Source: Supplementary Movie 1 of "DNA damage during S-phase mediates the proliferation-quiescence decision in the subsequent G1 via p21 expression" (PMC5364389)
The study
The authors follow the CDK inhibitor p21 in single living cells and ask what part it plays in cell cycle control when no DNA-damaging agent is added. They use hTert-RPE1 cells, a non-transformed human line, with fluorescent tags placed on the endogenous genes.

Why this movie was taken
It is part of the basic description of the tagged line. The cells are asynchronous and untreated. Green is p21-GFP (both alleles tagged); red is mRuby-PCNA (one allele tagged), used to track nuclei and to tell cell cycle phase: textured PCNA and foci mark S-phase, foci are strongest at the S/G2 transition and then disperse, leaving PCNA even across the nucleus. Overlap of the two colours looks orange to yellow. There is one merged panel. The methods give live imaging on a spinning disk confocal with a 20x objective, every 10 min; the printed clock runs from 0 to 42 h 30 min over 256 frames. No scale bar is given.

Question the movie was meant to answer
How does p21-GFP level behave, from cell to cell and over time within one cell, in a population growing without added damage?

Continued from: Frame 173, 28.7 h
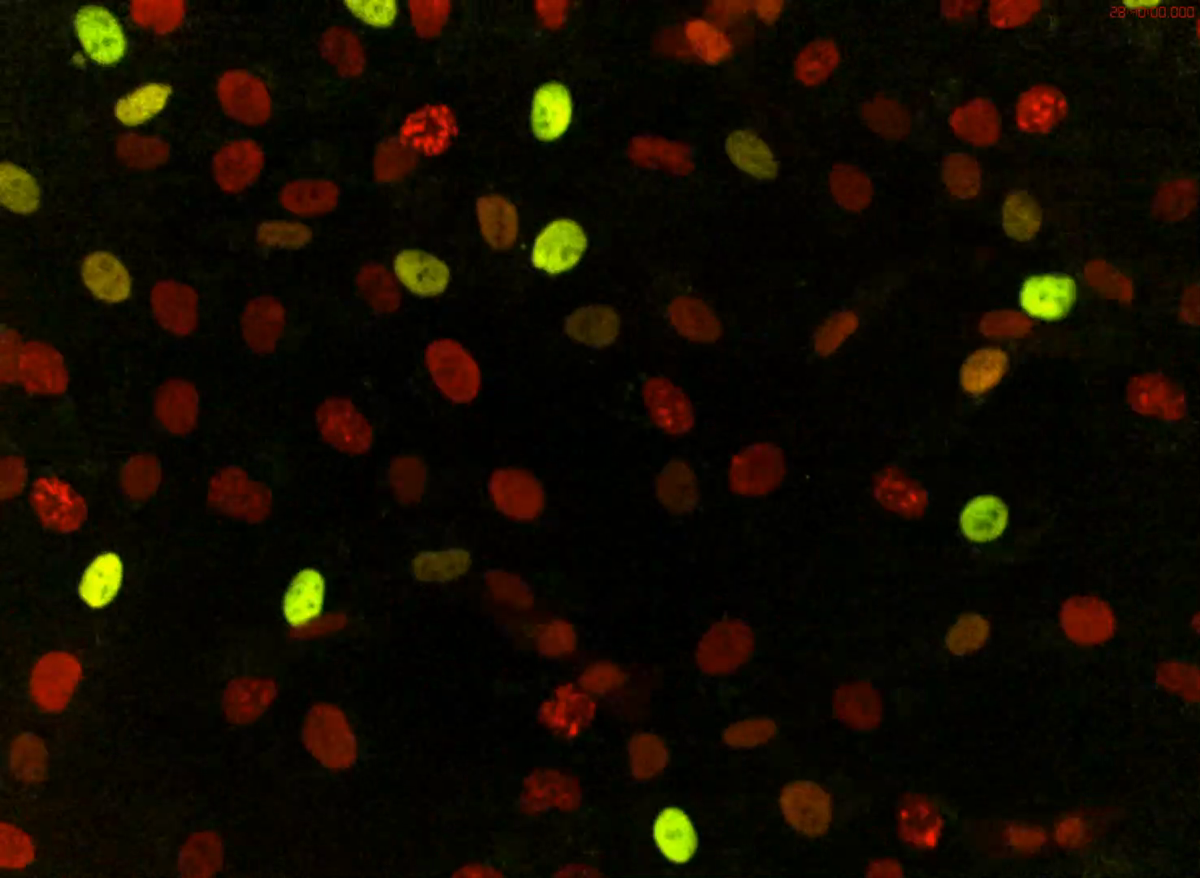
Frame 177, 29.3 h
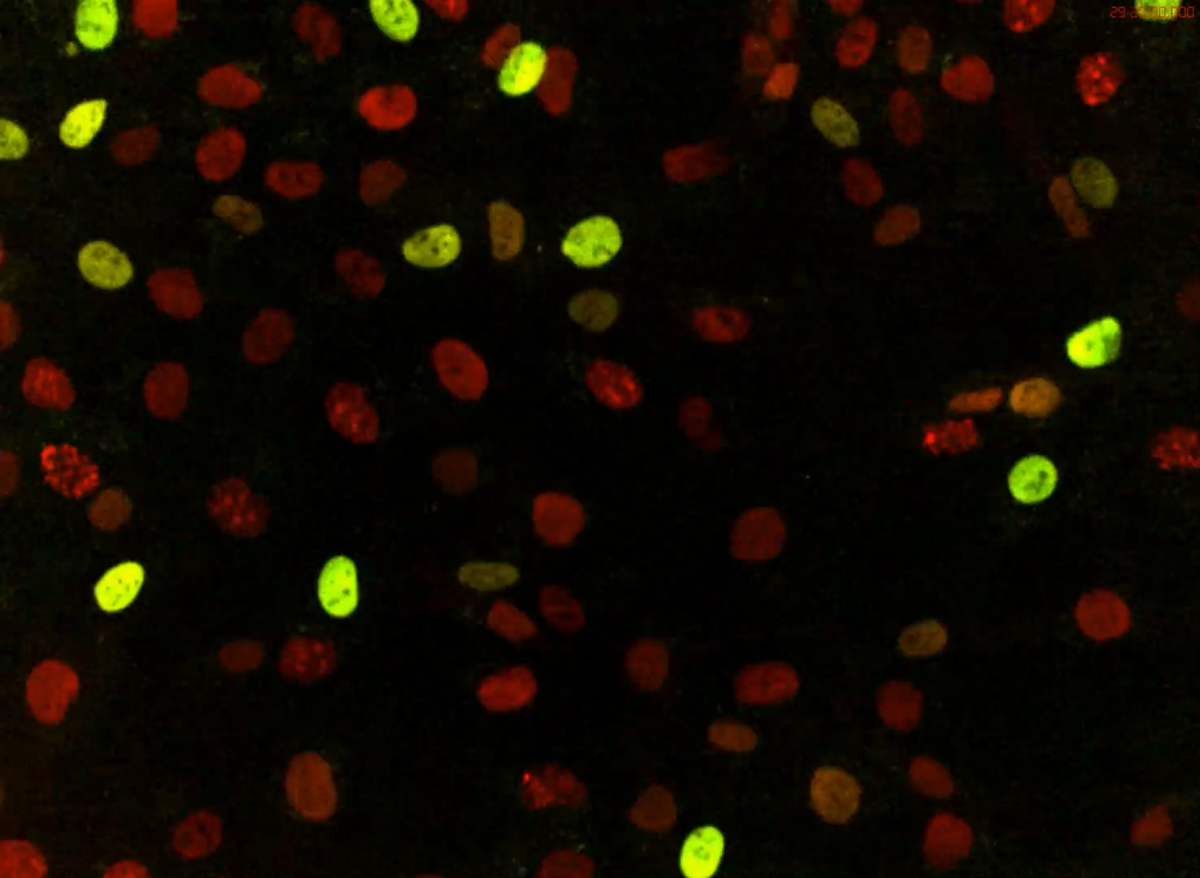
More cells finish replication in this interval, and again unloading PCNA does not promptly restore p21. Three nuclei with coarse PCNA foci (upper left-centre, below centre and lower right) become even; the first two do so by about 29.2 and 29.3 h, and all three remain p21-low. That adds to the case that ending CRL4-Cdt2 destruction only permits accumulation, while new synthesis probably sets its timing. The lower left-centre nucleus that became even earlier may now carry a faint p21 signal, suggesting delayed recovery, although the rise is near display variation.

Other cells are still replicating: the nucleus at the right edge develops coarser foci, while those at the left edge and right-centre retain theirs. None shows detectable p21, even beside p21-rich neighbours, so the difference arises within each cell.

The recent daughters below centre and at lower right crawl apart and stay p21-low in early G1. The strongly p21-positive cells migrate without replicating or dividing.

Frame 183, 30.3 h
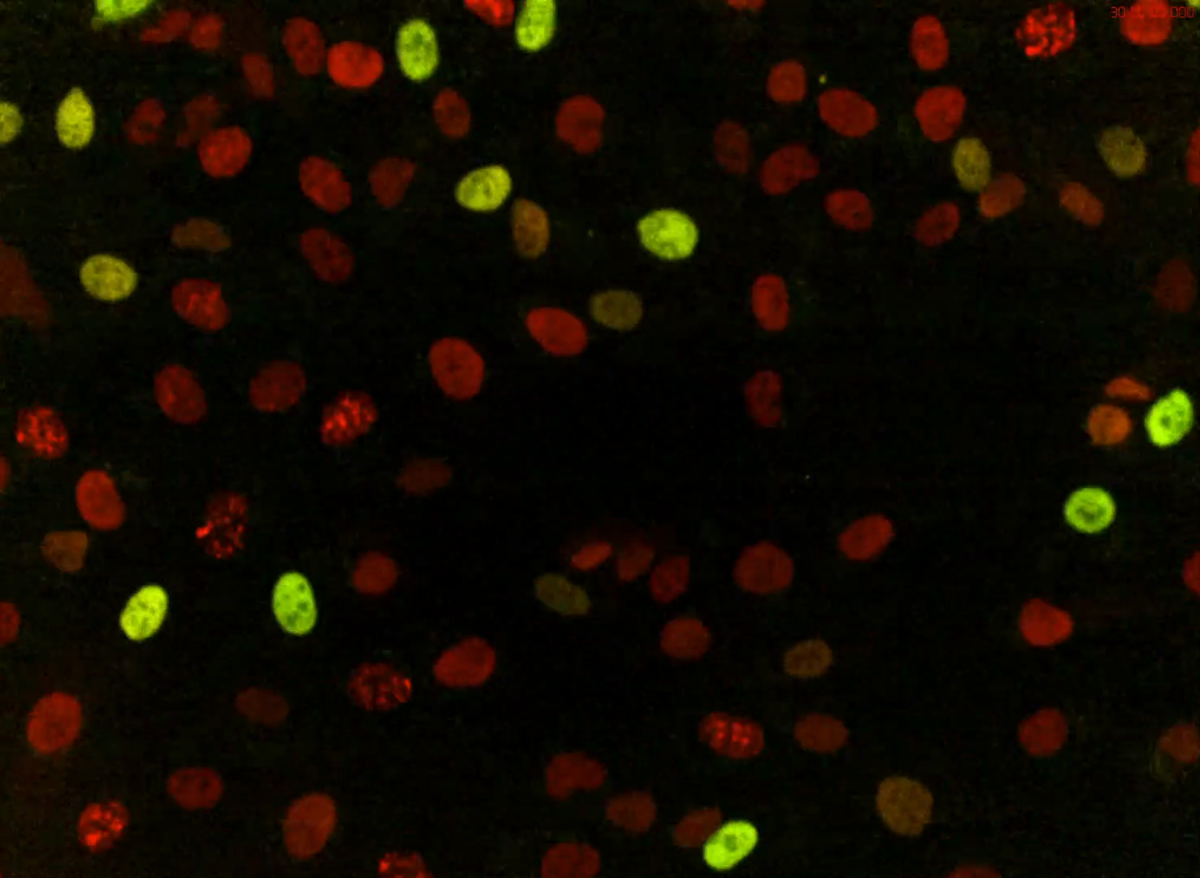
Five cells finish replication this hour, and their p21 still does not rebound promptly. PCNA foci vanish within about 10 min in the left-edge nucleus and in one below centre. In the right-centre nucleus they fade over about 20–30 min, and the right-edge nucleus is even by 29.8 h. The central nucleus coarsens to foci by 29.8 h and is even by 30.3 h, a brief terminal phase of replication. All remain p21-low, so loss of the CRL4-Cdt2 platform again permits accumulation without driving it. Nuclei still carrying foci also lack detectable p21.

The p21-low cell just below centre breaks down its nuclear envelope by 29.7 h and forms a p21-low pair by 30.0 h; an upper-left cell does likewise. A left-edge cell is dispersing PCNA now, probably entering mitosis.

Two moderate nuclei beside a bright right-hand cell shift toward PCNA and stay there when their neighbours recover from a display dip, suggesting modest p21 loss. The strongly positive cells neither replicate nor divide.

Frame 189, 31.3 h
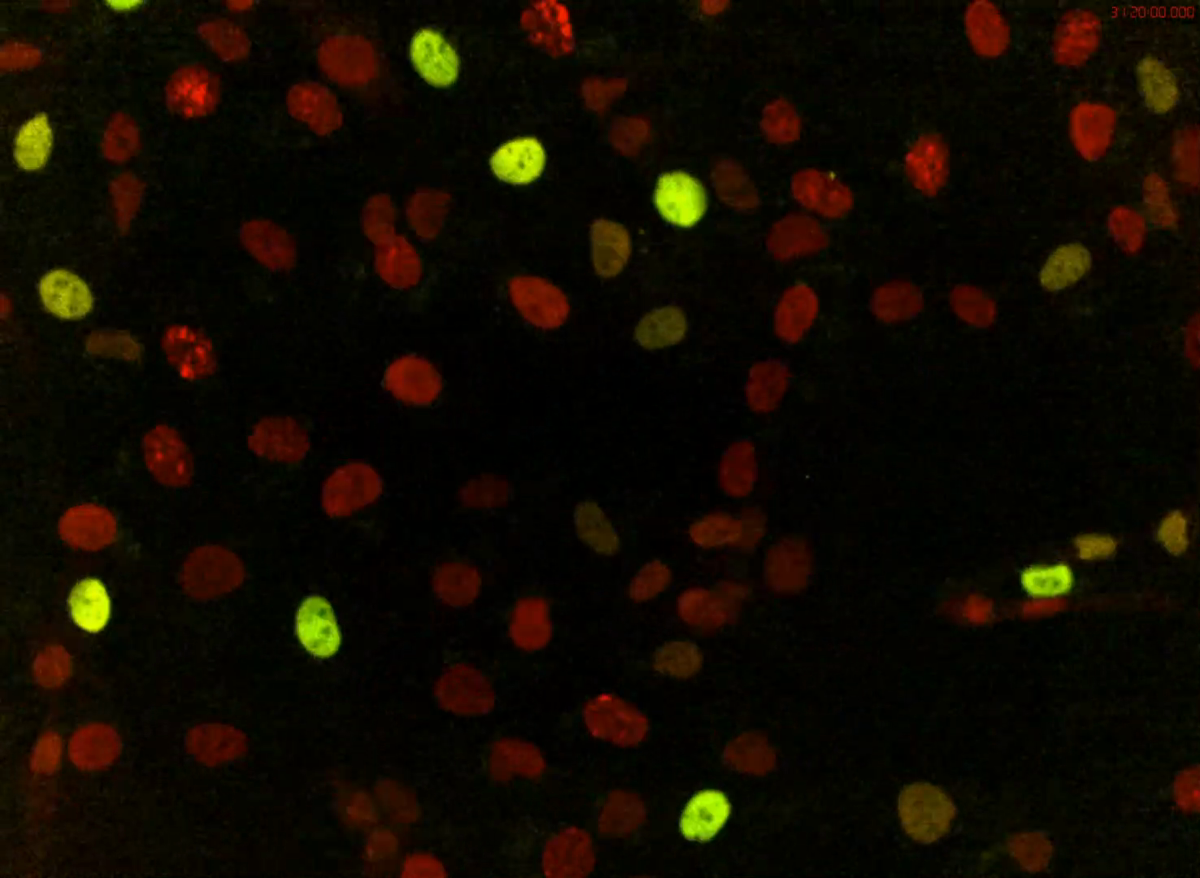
P21 regained in G2 carries through mitosis into both daughters. The cell that recovered p21 after finishing S-phase at about 27.0 h, now beside the bright cells near the right edge, disperses its contents at 30.5 h as its nuclear envelope breaks down, about 3.5 h after its foci vanished. A pair replaces it by 30.8 h, and both sisters gain p21 relative to PCNA by 31.3 h, faster than flicker explains. The matched rise suggests shared maternal cause, probably inherited p53 activity or p21 mRNA driving synthesis, with re-import into small nuclei adding to it. Its earlier shift toward PCNA was therefore late G2, not loss of the whole response.

The G1 daughter left of centre that began switching p21 on at about 24.5 h continues its climb, passing from moderate to strong p21 at upper left-centre during this hour without foci or mitosis. Its mother was p21-low, so a low mother does not fix a low fate.

New pairs at upper centre and at right, just below a bright cell, remain p21-low.

S-phase exit again brings no prompt recovery. Coarse PCNA foci disappear by 30.7 h in one left-hand nucleus and between 31.0 and 31.2 h in another; both stay p21-low. Two left-hand neighbours develop coarser foci, also without detectable p21. The already p21-rich cells that remain in view neither replicate nor divide.

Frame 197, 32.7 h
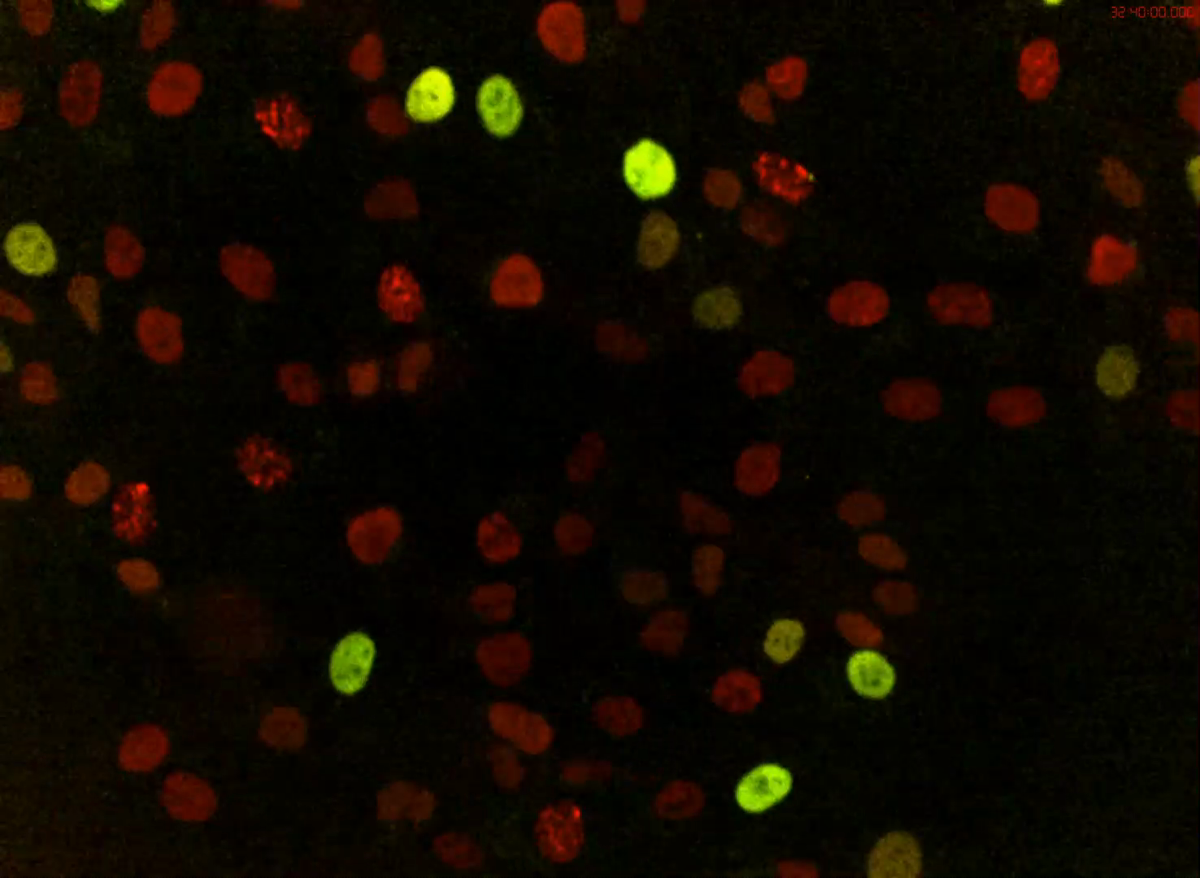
The main new event is a loss of p21 within one cell. A moderately p21-positive, PCNA-poor nucleus below the bright upper-central cell loses p21 step by step over about an hour and a half as it crawls upward, and none is detectable by 32.7 h. Two moderate neighbours keep theirs, so flicker is an unlikely cause. A modest p21 level is therefore reversible without division, as in the two PCNA-poor cells that shed p21 in the first ten hours. Its PCNA shows no foci yet, so the fall may precede or accompany S-phase entry, probably through reduced synthesis and Skp2- or Cdt2-dependent turnover.

A p21-low cell left of centre breaks down its envelope at 31.5 h, rounds up, and forms separate daughters by 32.7 h, with little p21. It had lost its PCNA foci near 28.5 h, so its G2 lasted about 3 h without p21 becoming detectable: here the whole of G2 passed without recovery. A left-edge pair also appears by 32.5 h with at most faint p21, and a lower-left cell is dispersing PCNA now.

At least four focal nuclei become even and stay p21-low, while coarsening nuclei lack detectable p21. The p21-rich cells still in view migrate without replicating or dividing.

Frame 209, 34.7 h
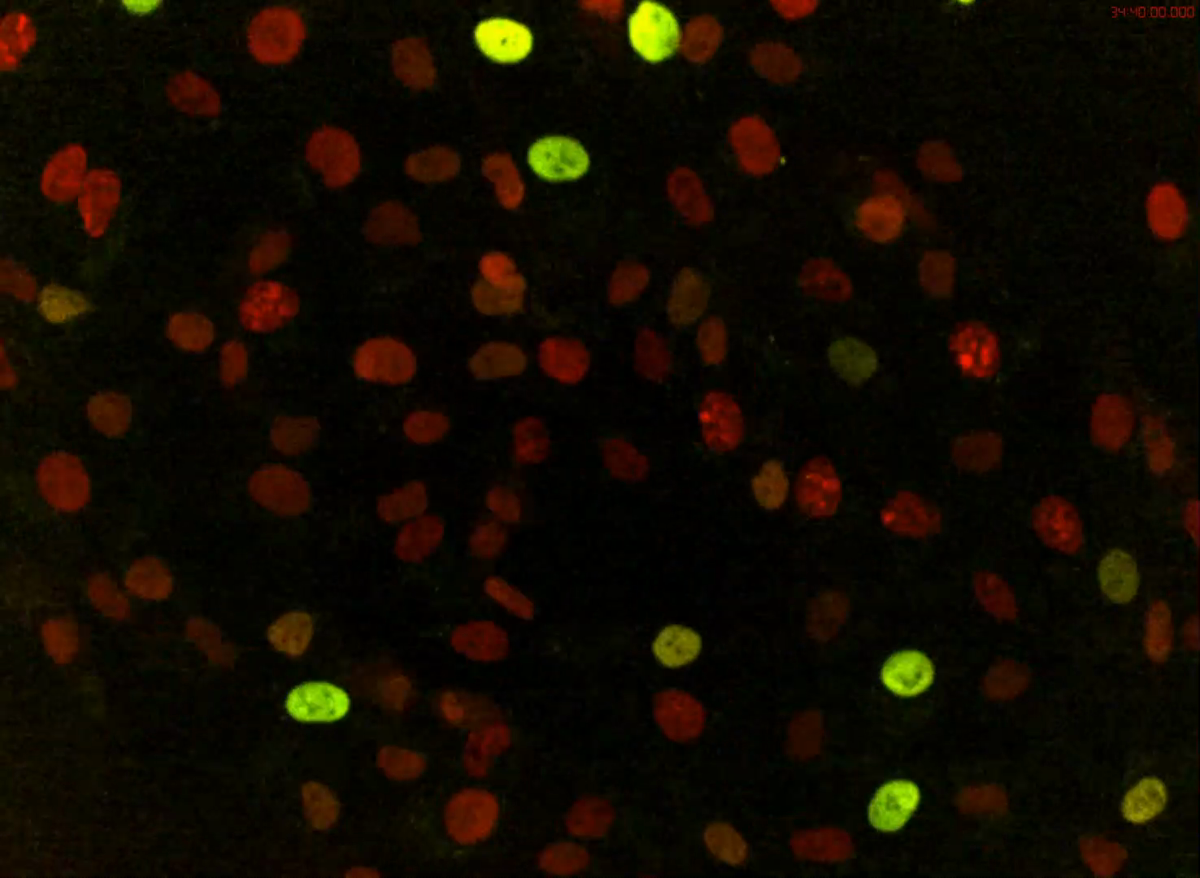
A p21-positive cell completes mitosis at the lower right edge after a long wait. It had carried moderate p21 since about 25.3 h and showed no S-phase foci in the eight hours since, with p21 rising relative to PCNA toward the end. Other cells here divide about 3 h after losing foci, so p21 in this large nucleus probably delayed G2 without blocking mitosis. Its p21 spreads through the cell by 33.3 h, as expected at envelope breakdown. By 33.7 h it lies in two parallel, compact bright bodies, and by 34.0 h in two p21-positive daughter nuclei. Compaction and nuclear re-import probably explain the sudden brightness, and the pair then leaves the field.

The nucleus that lost its p21 by 32.7 h remains p21-negative while its PCNA nearly doubles, as expected if it is returning to the cycle.

The daughters left of centre born by 32.7 h start p21-low but gain p21 relative to PCNA over two hours, modestly but in parallel, suggesting slow G1 accumulation. A neighbouring p21-low cell divides between 33.0 and 33.7 h.

Several nuclei right of centre develop PCNA foci together without detectable p21. The left-central focal nucleus is even by 33.7 h and still p21-low an hour later. The strongly p21-positive cells neither replicate nor divide.

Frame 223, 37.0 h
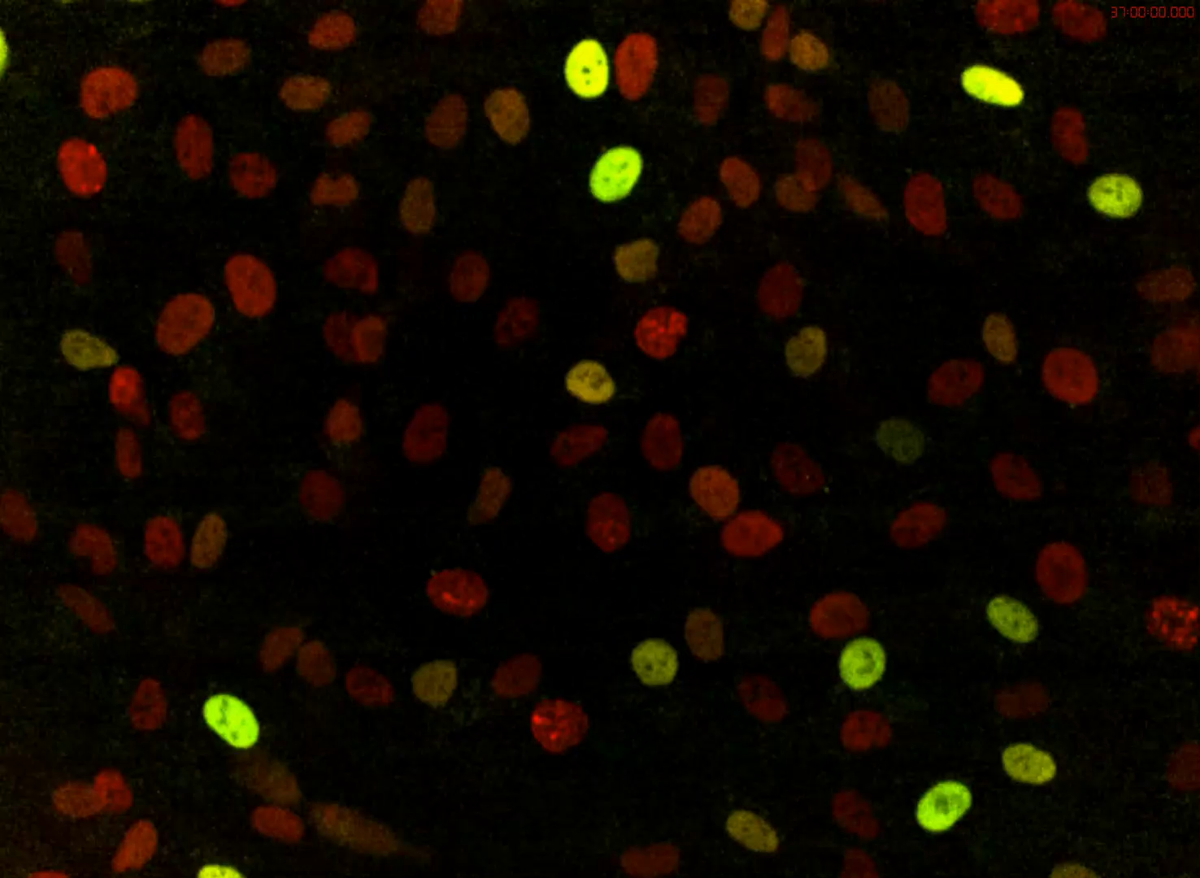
A recently born G1 cell turns on p21 markedly while its neighbour replicates. The central nucleus that overlapped a dimmer one at 34.7 h is a daughter of the p21-low cell that divided left of centre between 33.0 and 33.7 h. It starts PCNA-rich with little p21, then gains p21 step by step from about 35.5 h, two hours or so after birth, to become distinctly p21-positive by 37.0 h. Adjacent nuclei do not shift together, so display variation cannot explain it; synthesis has probably overtaken turnover, perhaps through p53. Its mother had no detectable p21, so the protein was newly made. Beside it, a p21-low nucleus develops PCNA foci by 37.0 h, so the opposing states arise within individual cells.

Several focal nuclei finish replication: left-centre, right-centre and centre by about 35.5 h, another near the centre by 35.8 h, and a large left-hand one by 36.4 h. Most stay p21-low, though the central one shows a gradual, modest p21 rise from about 36 h, fitting slow, variable recovery in G2.

Two cells left of centre disperse PCNA at 36.2 h, and a weakly p21-positive lower-left cell does so by 36.7 h, probably entering mitosis. The strongly p21-positive cells neither replicate nor divide.

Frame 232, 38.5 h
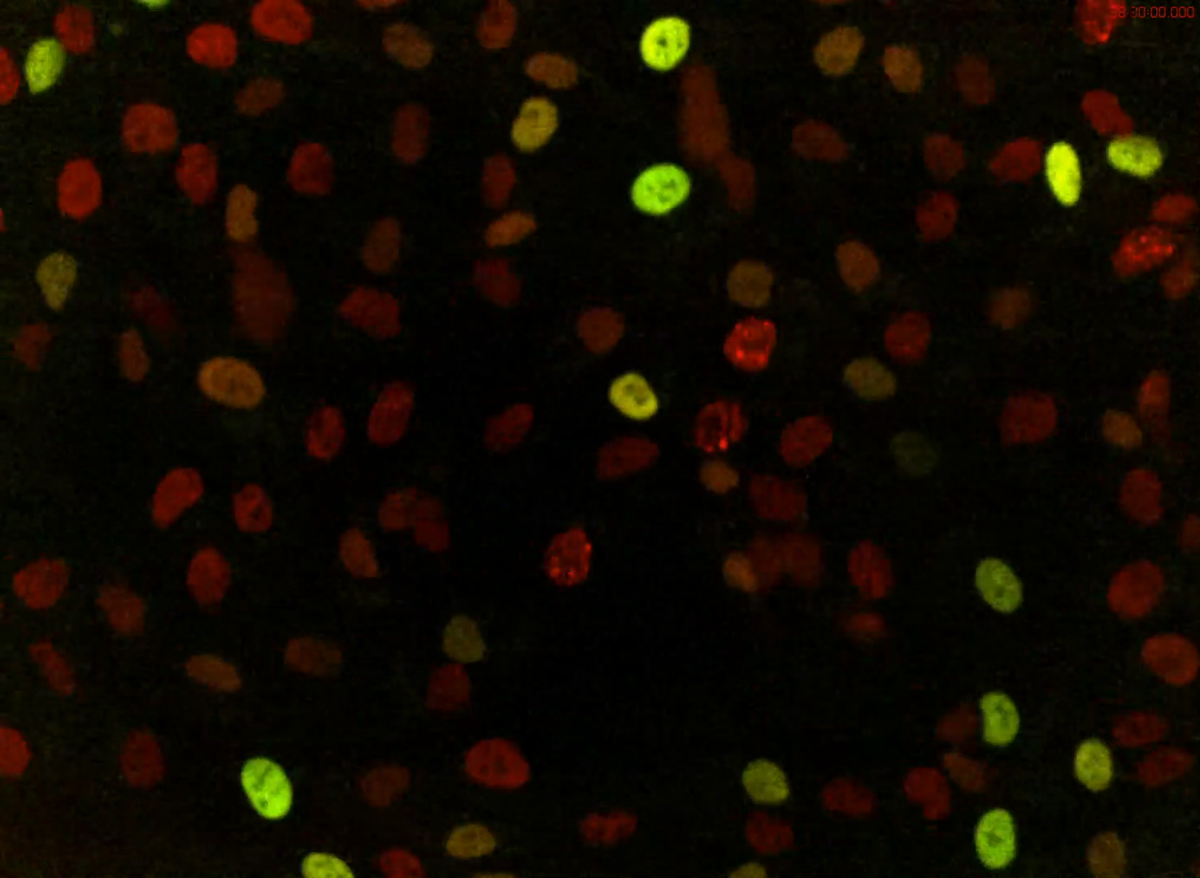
P21 regained after S-phase again passes through mitosis. Near the centre, the nucleus that lost its foci at about 35.3 h and slowly gained weak p21 disperses at 37.5 h as the envelope breaks down, a G2 of roughly 2.2 h, and by 38.3 h two small nuclei with weak to moderate p21 sit apart. The lower-left cell suspected of entering mitosis at 36.7 h did divide: two p21-positive daughters form by about 37.3 h, and the one still followed is distinctly p21-positive by 38.5 h, probably reflecting early G1 synthesis as well as inheritance. p21-low cells in the upper centre, at left and beside the central division disperse PCNA by 38.3 h, entering mitosis.

A second cell recovers p21 in G2: the large left-hand nucleus that lost its foci near 36.4 h is evenly stained and becomes p21-positive from about 37.3 h, within an hour of finishing replication. A moderate nucleus at upper left-centre also gains p21, and the central G1 cell that switched p21 on continues its climb.

Replication still excludes detectable p21: foci coarsen in three central nuclei, while a lower-centre nucleus becomes even by 38.3 h without immediate recovery. The strongly p21-positive cells neither replicate nor divide.

